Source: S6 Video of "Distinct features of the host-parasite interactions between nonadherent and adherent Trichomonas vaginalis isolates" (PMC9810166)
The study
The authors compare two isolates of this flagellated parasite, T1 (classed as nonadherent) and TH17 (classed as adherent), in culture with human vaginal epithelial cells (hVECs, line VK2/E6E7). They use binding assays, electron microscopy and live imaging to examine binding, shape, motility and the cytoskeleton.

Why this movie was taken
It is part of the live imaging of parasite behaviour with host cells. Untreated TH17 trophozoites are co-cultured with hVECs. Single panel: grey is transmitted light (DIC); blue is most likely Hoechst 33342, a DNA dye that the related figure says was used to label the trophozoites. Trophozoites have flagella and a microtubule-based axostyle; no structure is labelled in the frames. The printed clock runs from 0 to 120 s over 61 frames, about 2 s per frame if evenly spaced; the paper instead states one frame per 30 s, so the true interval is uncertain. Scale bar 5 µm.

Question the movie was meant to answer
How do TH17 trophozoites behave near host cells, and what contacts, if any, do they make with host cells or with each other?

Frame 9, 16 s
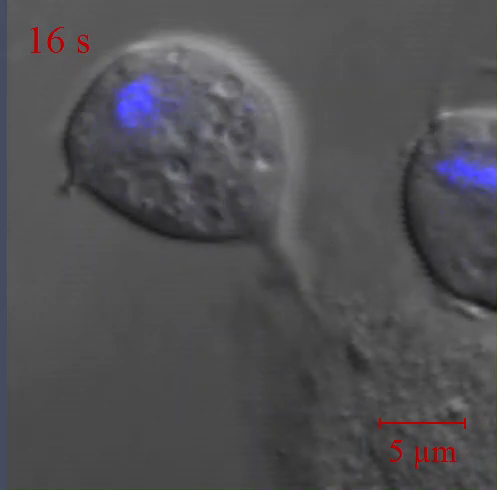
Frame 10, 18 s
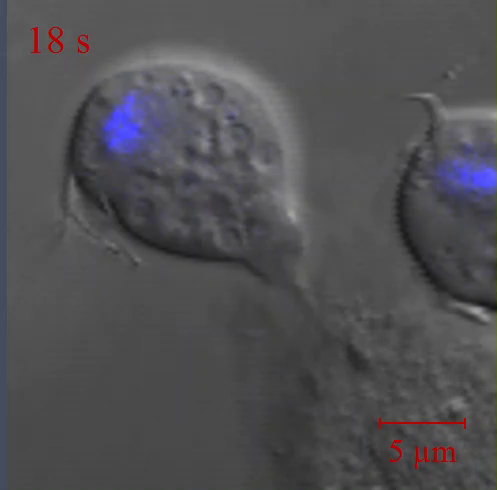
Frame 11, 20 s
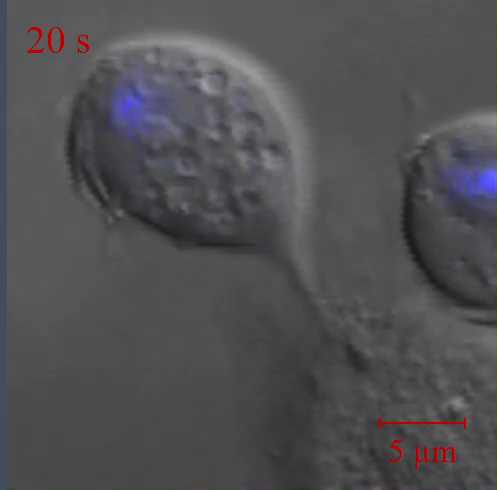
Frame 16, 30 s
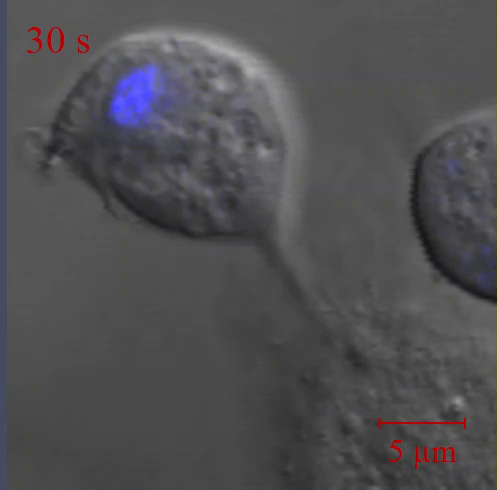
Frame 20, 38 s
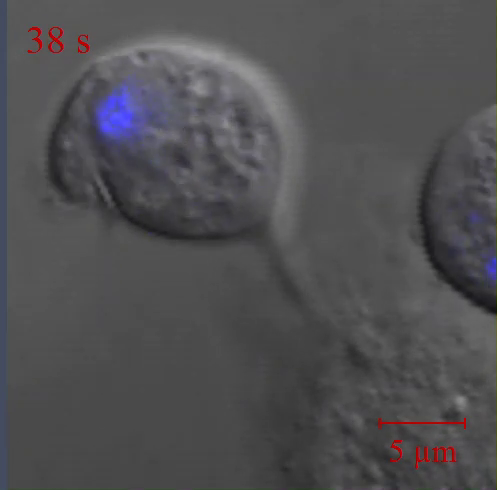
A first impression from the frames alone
Link recoils tend to come one frame after the front is drawn to a point or beak. Seen in frames and notes: the front carries a point at 16 s and the link shortens at 18 s. The front is narrowed with flagella at its tip at 30 s and the link shortens at 32 s. A beak forms at 44 s and the body sinks back at 46 s. A beak at 64 s is followed by a kinked, swollen link at 66-68 s. Inference: the soft anterior and the rear link may act as two compliant elements in series, loaded together when the flagella pull from the tip and released together. The coupling is incomplete: the beaks at 78 and 88 s lead to little link change, and the link base was already widening at 42 s. The first three recoils are about 14 s apart by the clock, but three events cannot establish a rhythm.

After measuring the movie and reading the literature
Parasite's anchor stalk bulges before its front sharpens
In one tethered Trichomonas cell, the anchoring stalk had already begun to swell before the front became strongly beaked in 2 of 4 events, so this movie does not show the front and stalk being stretched and released together.

The tests that would settle this cannot be run here: no second tethered cell was found in sampled sheets of five other movies, there is no 3-D view, and my front scoring was not truly blind. What follows is one cell with four link events.

A trophozoite hangs from a host cell by a thin rear link. The first reader proposed that a beak at the front is followed one frame later by link recoil, as though two soft parts in series were loaded and released together.

The association is partly there. The analysed field is steady, with no repeated frames. The link is disturbed at 14-20, 32, 42-48 and 66-68 s, with a weak flare at the junction at 70 s. Shuffled front crops gave strong beaks at 16, 30, 44, 64, 78 and 88 s. With the reader's recoil times, 4 of 4 events follow a strong beak by one frame (p = 0.02 by circular shift).

The proposed order is weaker than that. Link change had begun a frame before the strong beak in 2 of 4 events (14 and 42 s), although mild beaking was already present at 40-42 s. The body does not sink at 46 s. If recoil means collapse or flare at the junction, 2 of 4 follow a strong beak (p = 0.056), and 2 of 6 strong beaks have no sequel. Nor does the link look stretched at the beak: in 2 of 4 events it is already swollen. At 52-62 s, with the body high on a thin link, there is no strong beak.

In 2 of 4 episodes a swelling about 2.5 um from the junction is found nearer the body in later frames, at 0.8 um by 18 s and 0.6 um by 48 s. One episode is compatible, and the 32 s one shows no distal swelling. The distal signal leads the junction signal no better than it coincides (r = 0.53 at both lags). That material moves, and that its uptake shortens the link, is untested.

Orientation is a confound: beaks appear in 15 of 26 frames with a bright nucleus and 3 of 27 with a dim one. It is not a complete answer, because within bright frames all 4 strong beaks are followed by a reader-defined event. A true weak association remains possible.

The paper already reports the bulging and shrinking anchor, with this cell in Fig 5B; it gives no direction and no front-rear order. Its time labels disagree with the movie clock, so intervals are uncertain. The series-spring reading is not supported; the solid core, link bulging, is in print.

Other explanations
1. Two compliant elements in series, loaded and released together (the reader). For: 4 of 4 at lag +1 with the reader's times. Against: a loaded link should be thin and stretched at the beak, yet in 2 of 4 (16 and 44 s) it is already swollen; at 52-62 s the body is high on a thin link (lower edge 223-232 px) with no strong beak (scores 0-1). Force or tension was not measured. Likelihood about 0.12.
2. Rolling or focus change of a cell of nearly constant shape makes both appear. For: beak visibility tracks nuclear brightness. Against: it does not easily make a local bead on the link with its foot in place. Untested in 3-D. Likelihood about 0.2 as the whole explanation.
3. A rear-led event: link contraction or swelling uptake deforms the body and helps form the beak. For: link precedes the strong beak in 2 of 4. Against: at 30 s the beak comes with little link change, at 64 s the link follows within a frame, and mild beaking is present by 40-42 s. Likelihood about 0.18.
Pure noise, stage drift or duplicate frames: rejected for the link events.

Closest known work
Nearest opened: PMC9810166 (the source). Same: same cell, same bulging and shrinking of the anchor. Left as new: only the positions of swellings per frame, ordered toward the body in 2 of 4 episodes, and their timing against the beak.
PMC10434240 (passages opened): TH17 amoeboid transformation and migration by time-lapse; no stalk swelling or beak coupling in the passages read.
PMC11900186 (not opened, search abstract only): membrane tension makes local bulges on retraction fibres; a different cell, no uptake into the body shown in that text.
PMC6334941 (not opened, search abstract only): theory of solid bodies moving along membrane tubes; analogy only.

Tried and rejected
Gradient segmentation and polar contour fitting failed to outline the cell. A blue-tint mask was too ragged for front curvature; the contour angle showed no lagged correlation with the link (lag +1 r = 0.07) but failed its positive control, so that null was not used. The first raw link deviation mixed swing with swelling and was replaced. A 14 s rhythm: collapse intervals are 14, 16 and 22 s and no link event follows from 72 to 104 s, so none is claimed. S5 was sampled for stalked cells, but its links are rope-like, run between parasites and are too coarse to score.

